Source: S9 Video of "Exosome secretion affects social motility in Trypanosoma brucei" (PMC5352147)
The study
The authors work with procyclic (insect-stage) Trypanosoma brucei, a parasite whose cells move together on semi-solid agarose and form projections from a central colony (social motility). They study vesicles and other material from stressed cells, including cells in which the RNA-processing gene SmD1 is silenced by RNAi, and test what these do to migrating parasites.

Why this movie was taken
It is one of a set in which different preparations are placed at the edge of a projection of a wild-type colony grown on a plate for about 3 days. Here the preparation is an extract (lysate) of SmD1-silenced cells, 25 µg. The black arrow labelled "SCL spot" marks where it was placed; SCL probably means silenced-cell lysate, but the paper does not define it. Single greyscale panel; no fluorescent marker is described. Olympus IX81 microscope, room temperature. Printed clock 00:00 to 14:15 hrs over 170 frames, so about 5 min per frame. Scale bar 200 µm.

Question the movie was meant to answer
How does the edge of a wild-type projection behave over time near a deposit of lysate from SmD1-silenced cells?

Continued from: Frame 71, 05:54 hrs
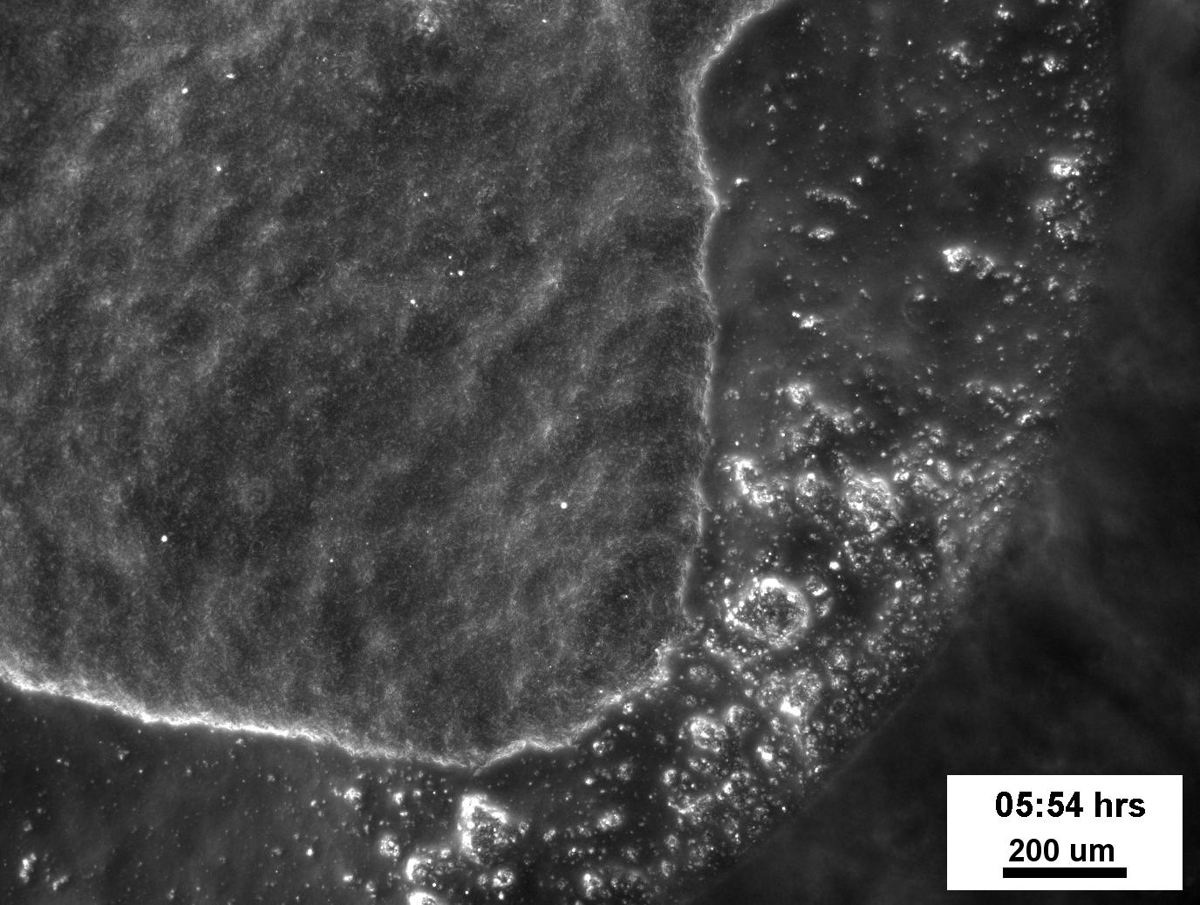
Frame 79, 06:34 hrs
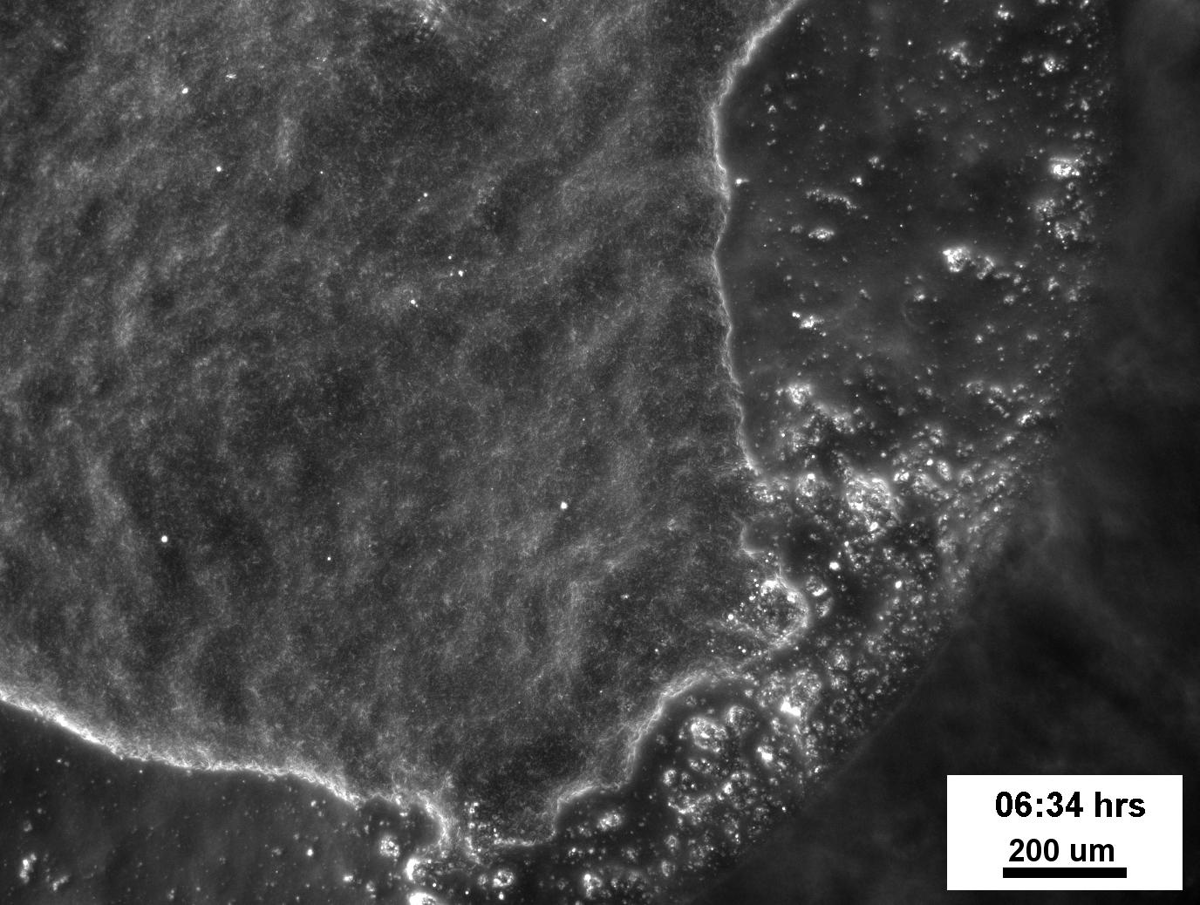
The parasites now overrun the large lysate clumps themselves, so even direct contact with the densest material neither repels nor stops them. The cells reach the ring-shaped clump around 06:09 and the block-like clump by about 06:14. By 06:34 they surround the first and cover most of the second, gaining roughly 190 µm and 125 µm in 40 minutes; a third clump is also engulfed. Both larger clumps lose their crisp outlines, while the granules still visible keep their places. Fluid probably soaks the dried material, which then scatters less light and may soften or dissolve; covering cells could also obscure it, so mechanical break-up by beating cells is not shown.

The front reaches these clumps as separate juts while cells between them lag, and its rim fades in the debris before partly re-forming. This again favours capillary wicking followed by refilling with cells. In sparser debris, the flanks gain only about 15-65 µm, and the pinned upper point still lags.

Swirling streaks appear behind the ring-shaped clump around 06:19, consistent with motile cells feeding the advance.

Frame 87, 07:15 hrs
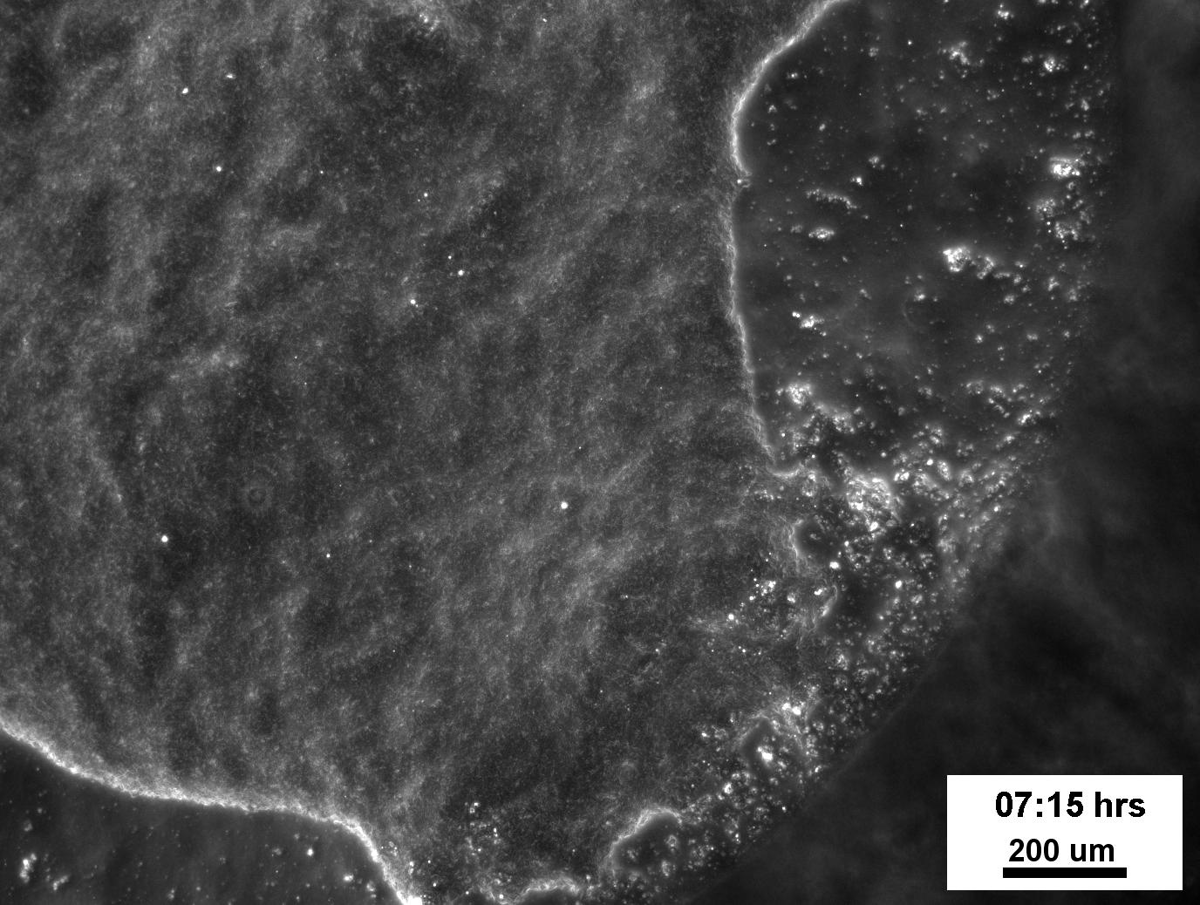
The parasites now swallow most of the lysate clumps along the drop's dried edge, so the projection fills the dense band rather than skirting it. Between the first two engulfed clumps, the front creeps until about 06:59. By 07:10 it has run through a group of rounded clumps, and it ends roughly 150 µm farther on. That jump again favours film wicking through debris, with cells refilling behind. A curved rim still outlines a bare pocket, suggesting that flow splits around poorly wetted spots.

Where the ring-shaped clump stood, only scattered bright granules remain, and they sit where they already sat in the intact clump. The cells have therefore not strewn the clump about: most of its material fades where it lies, probably wetted, dissolved or hidden by cells, and the toughest grains stay attached.

The lower flank gains about 45-65 µm, keeping its thick rim. The upper flank mostly gains 20-45 µm and catches on a speck by about 06:49, where it stays pinned to a sharp point. Shifting streaks still pass over the fixed ring-like mark, so cells that have spent hours on lysate-treated ground probably remain motile; no repulsion is visible.

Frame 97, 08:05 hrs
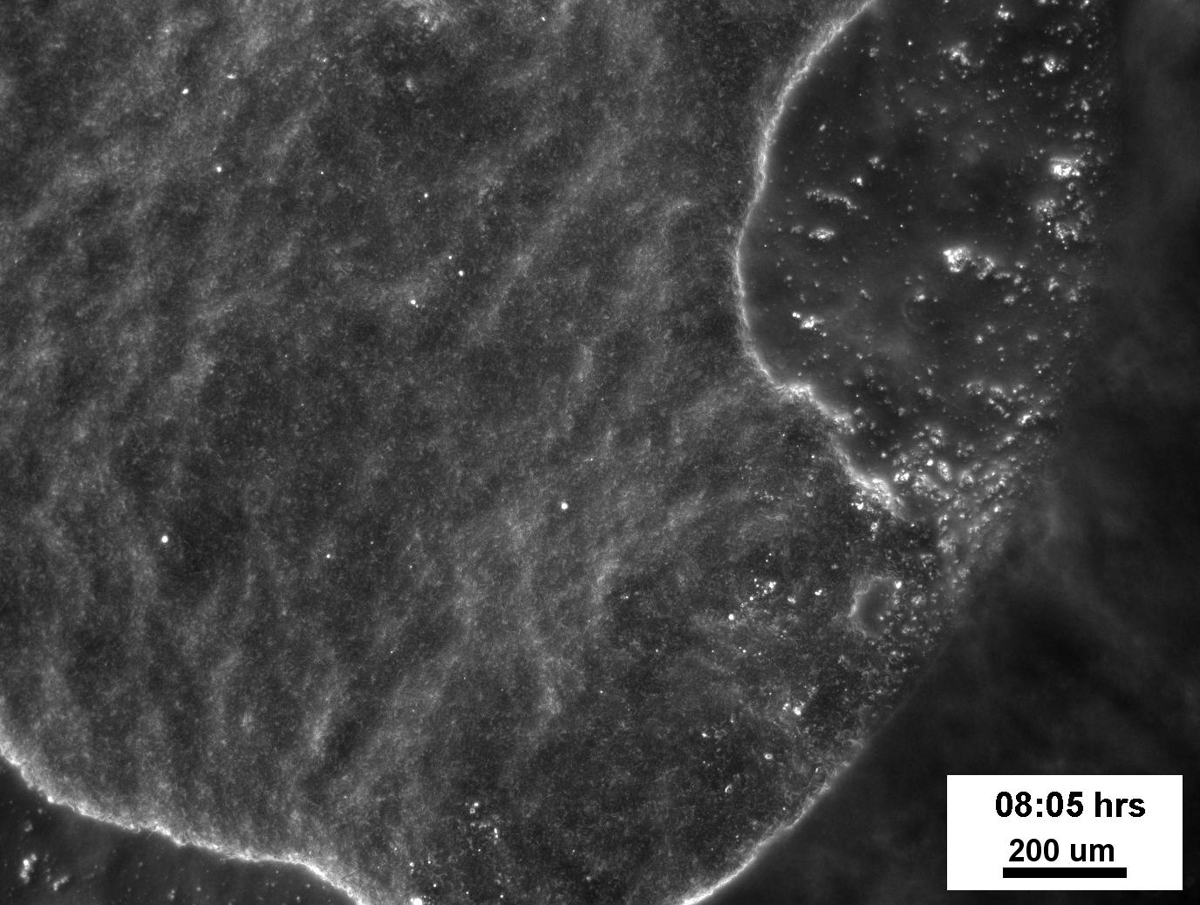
The parasites have now crossed the whole dense lysate band at the tip, and a continuous rim traces the drop's dried border there by 08:05. They fill the last open spaces first, closing the pocket near the lower edge by about 07:30. The rim along the border sharpens from about 07:40 to 08:05. Its smooth curve suggests the film is held at the old drop edge, though it is too soon to say whether the cells will stop there. One ring-like bare pocket persists, probably where wetting is poor.

Behind the front, only about a fifth of the bright clump material is still visible, as granules fixed in their original places. This further suggests that the lysate fades as it is wetted, dissolved or covered, rather than being carried off in pieces by swimming cells.

Farther up the band, the front surges about 190 µm into debris, mostly after 07:50. The stretch just above gains under 20 µm. The pinned point finally releases around 07:50-08:05 and smooths out, as expected of a stretched film edge. The lower flank gains about 45-70 µm. Arcing streaks sweep toward the debris, suggesting continued cell supply; no repulsion is visible.

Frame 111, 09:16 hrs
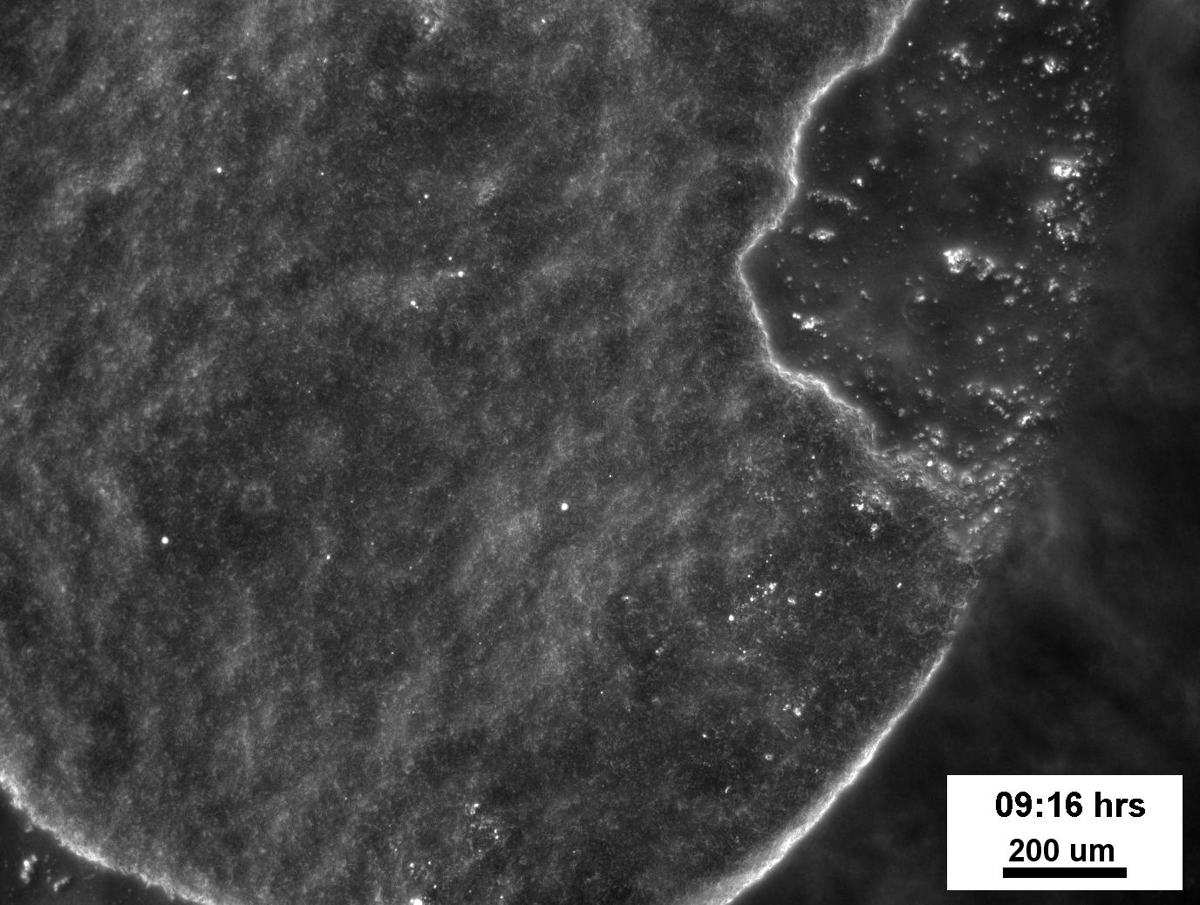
The parasites now fill the crossed part of the lysate band, but their spread nearly halts at the drop's old border. In 71 minutes the front there gains only about 10-40 µm, after exceeding 3 µm per minute inside the debris, and its rim brightens and extends farther up the border. Cells and fluid are probably backing up behind a pinned film edge. They stop where the lysate ends, so repulsion by it is an unlikely cause. The blurred surface beyond may lie at a different height, making a physical barrier plausible; preference for the lysate cannot be excluded.

The ring-like pocket fills between 08:15 and 08:31, so poor wetting there was temporary. The upper flank gains about 50-60 µm on one stretch, but beside it one point barely moves, sharpening a notch, as expected of local pinning. The lower flank gains about 30-80 µm, so the community has not arrested overall. Shifting streaks suggest its cells remain motile.

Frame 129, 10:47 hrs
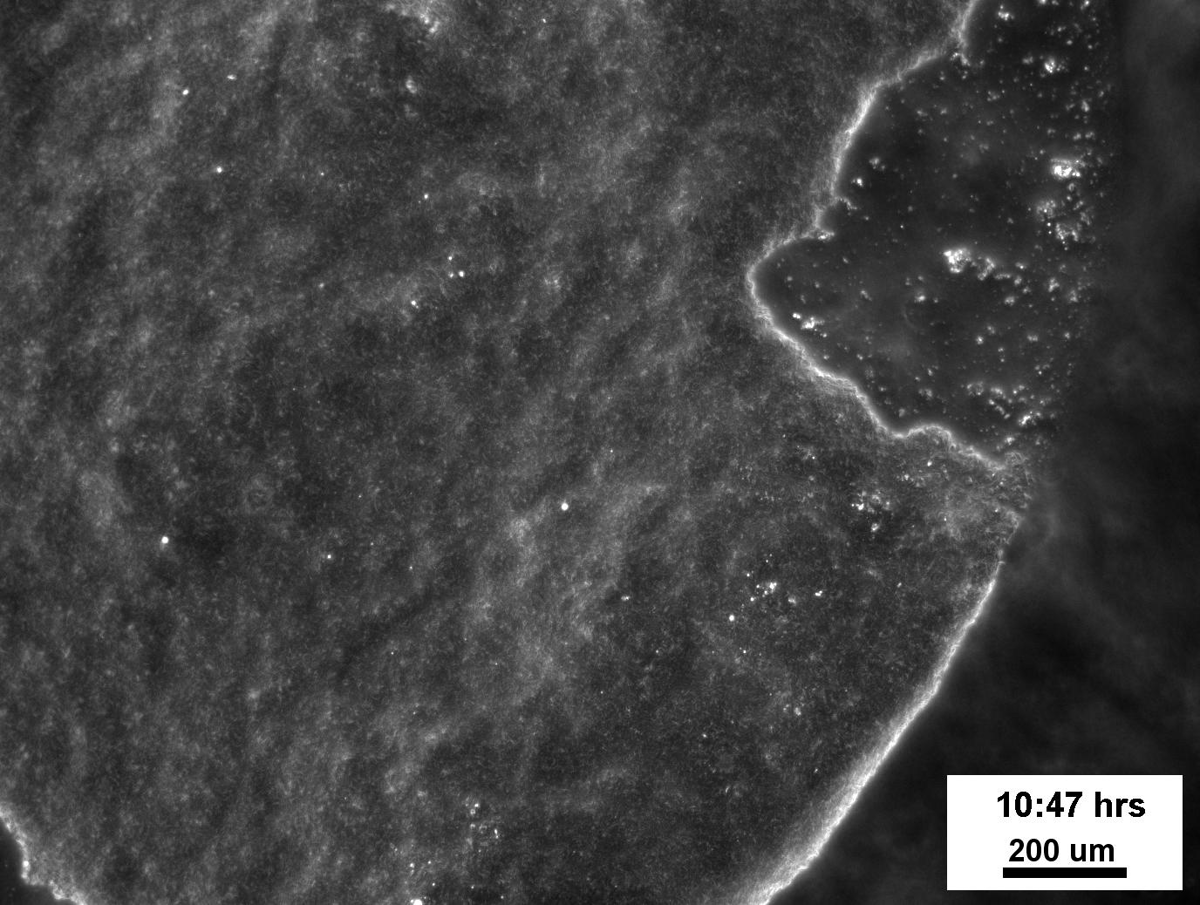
The parasites keep filling the remaining lysate-covered ground, with no retreat, while spread across the drop's old border slows to a creep. In 91 minutes that front gains only about 5-40 µm, most near the lower edge and always under 0.5 µm per minute, against roughly 70-85 µm along the upper flank and 50-95 µm on the lower flank. The slow outward movement favours a resisting fluid edge over a complete barrier or a halt in the cells.

Inside the dense band, the front's diffuse edge becomes a sharp rim by about 10:17, and the rim along the border lengthens by roughly 100 µm. This fits the earlier idea that film wicks through debris first and cells refill it.

The notch tip gains only about 20-40 µm and rounds off, while its upper wall reaches the row of debris by about 10:02-10:17 and then the next clump, leaving a deeper recess. Capillary pull could explain this uneven advance. Cells on the lower flank also engulf clumps. Streaks still shift over fixed specks, suggesting continued motility.

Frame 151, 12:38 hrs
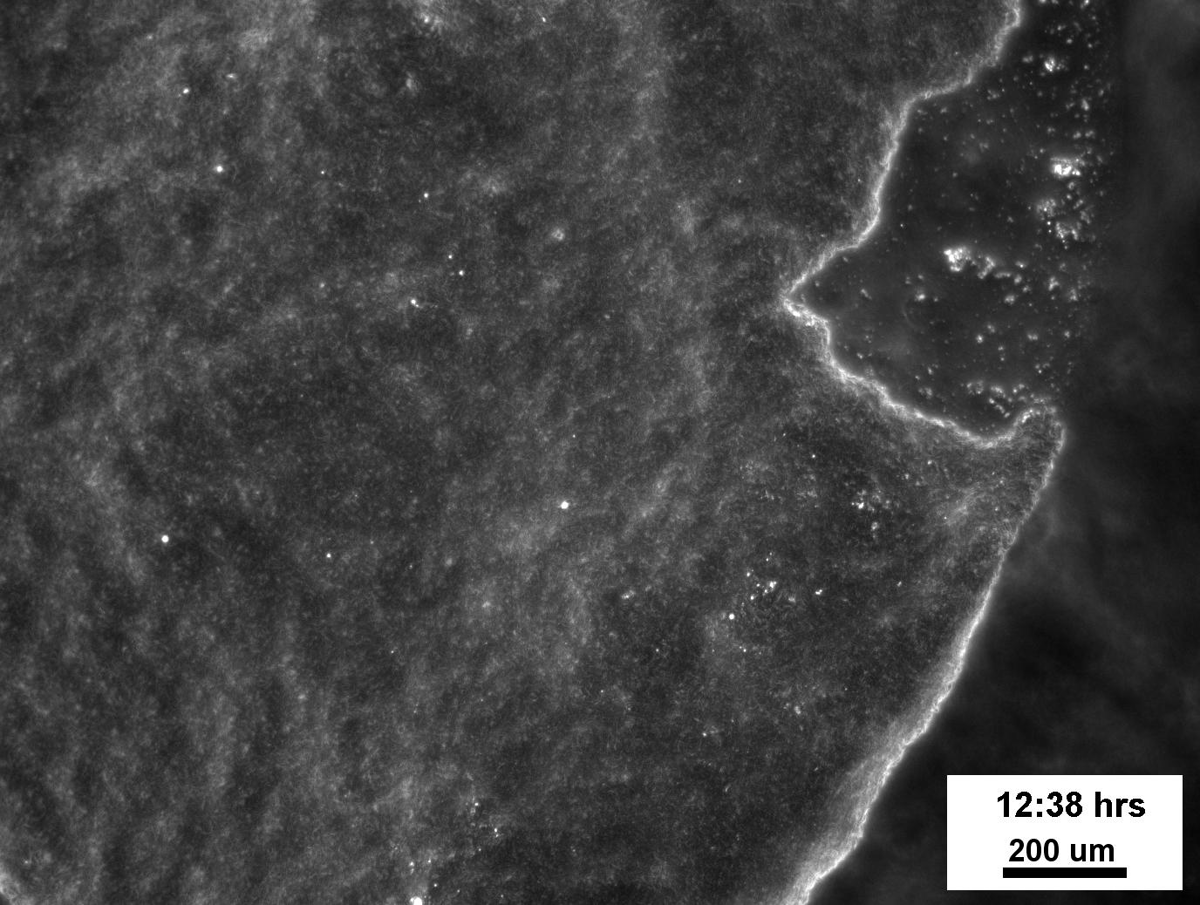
The parasites keep closing in on the remaining lysate from three sides, while the front along the drop's old border still only creeps outward: about 0-40 µm in 111 minutes. The cells gain about 75-80 µm on the upper flank and roughly 80 µm on the lower one, around 0.7 µm per minute. Because these flanks were already slow, this looks like their usual pace rather than a late toxic effect.

Where cells cannot easily cross the border, they spread along it. A diffuse edge reaches ahead by 11:07, sharpens into a rim by 11:43, then advances again after 12:03 and meets the next debris, forming a hook by 12:38. This repeats the proposed wicking, then refilling with cells.

At the notch, cells barely advance until about 11:23. Between 11:43 and 12:03 the film juts around the clump on its lower wall, and the recess narrows to a point, as capillary pull would predict. Shifting streaks over fixed specks suggest continued motility; there is still no retreat.

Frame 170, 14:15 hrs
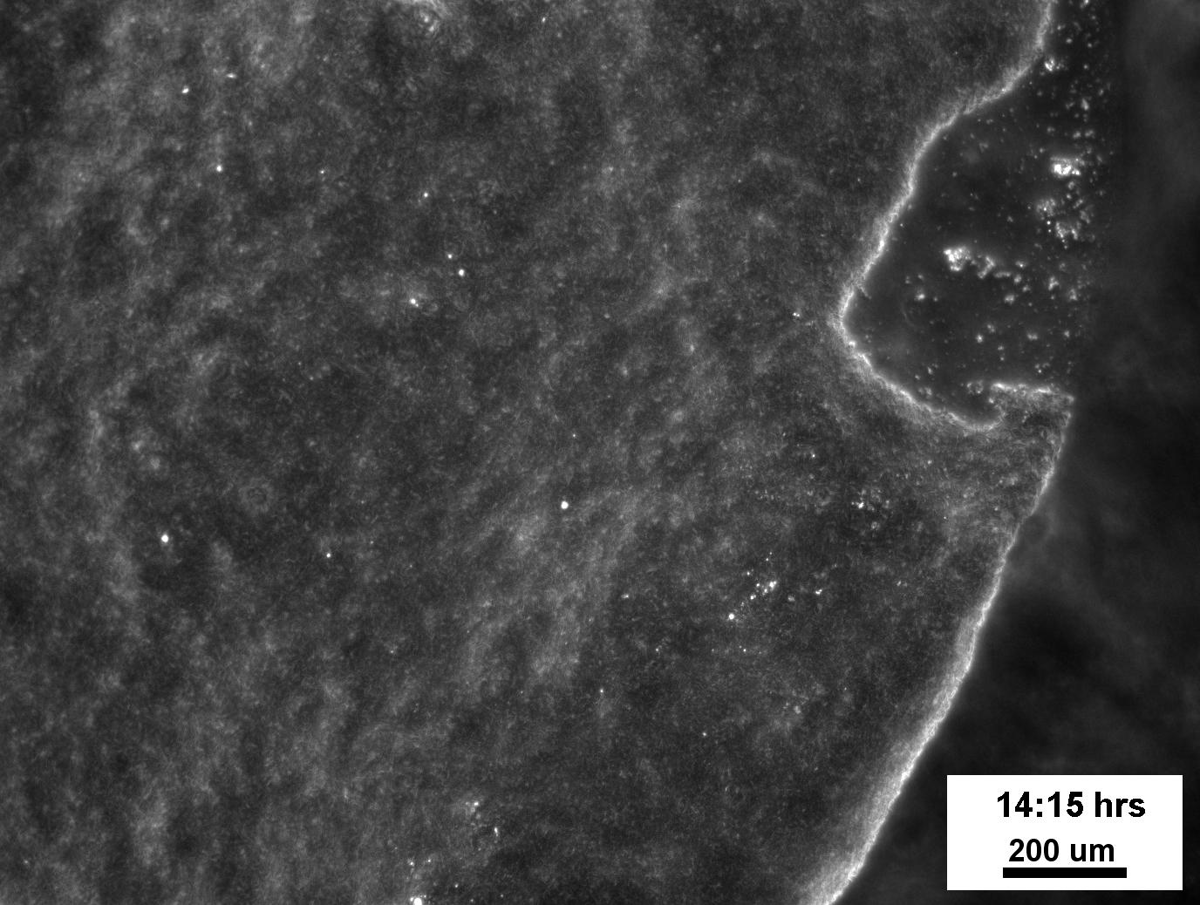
The parasites keep covering the last lysate-bearing ground, and after more than 14 hours the projection shows neither retreat nor general arrest. Cells and fluid now fill the pointed recess fastest: its tip moves about 85-90 µm in 97 minutes, and it is smoothly rounded by 13:59. A small clump stays fixed as the rim leaves it behind, suggesting that a pinned corner released and surface tension helped smooth it.

The upper flank gains about 50-70 µm in places, but much less just above the recess. Along the drop's old border the front barely creeps, about 0-15 µm, with up to about 40 µm near the lower edge. At the hook, by contrast, a diffuse, tangled edge works through the next row of debris between about 13:19 and 13:49, then draws into a continuous rim along that row by 14:15. This repeats the proposed order, film first and cells refilling behind.

Shifting streaks suggest the cells remain motile. At this dose and place the lysate therefore does not visibly repel or immobilise the community. In a companion movie with no deposit a wild-type tip advances about 1.5 µm per minute, so nothing here looks like a lasting slowdown before the drop's border; without a buffer or control-lysate drop, a modest speeding or attraction by lysate still cannot be judged.

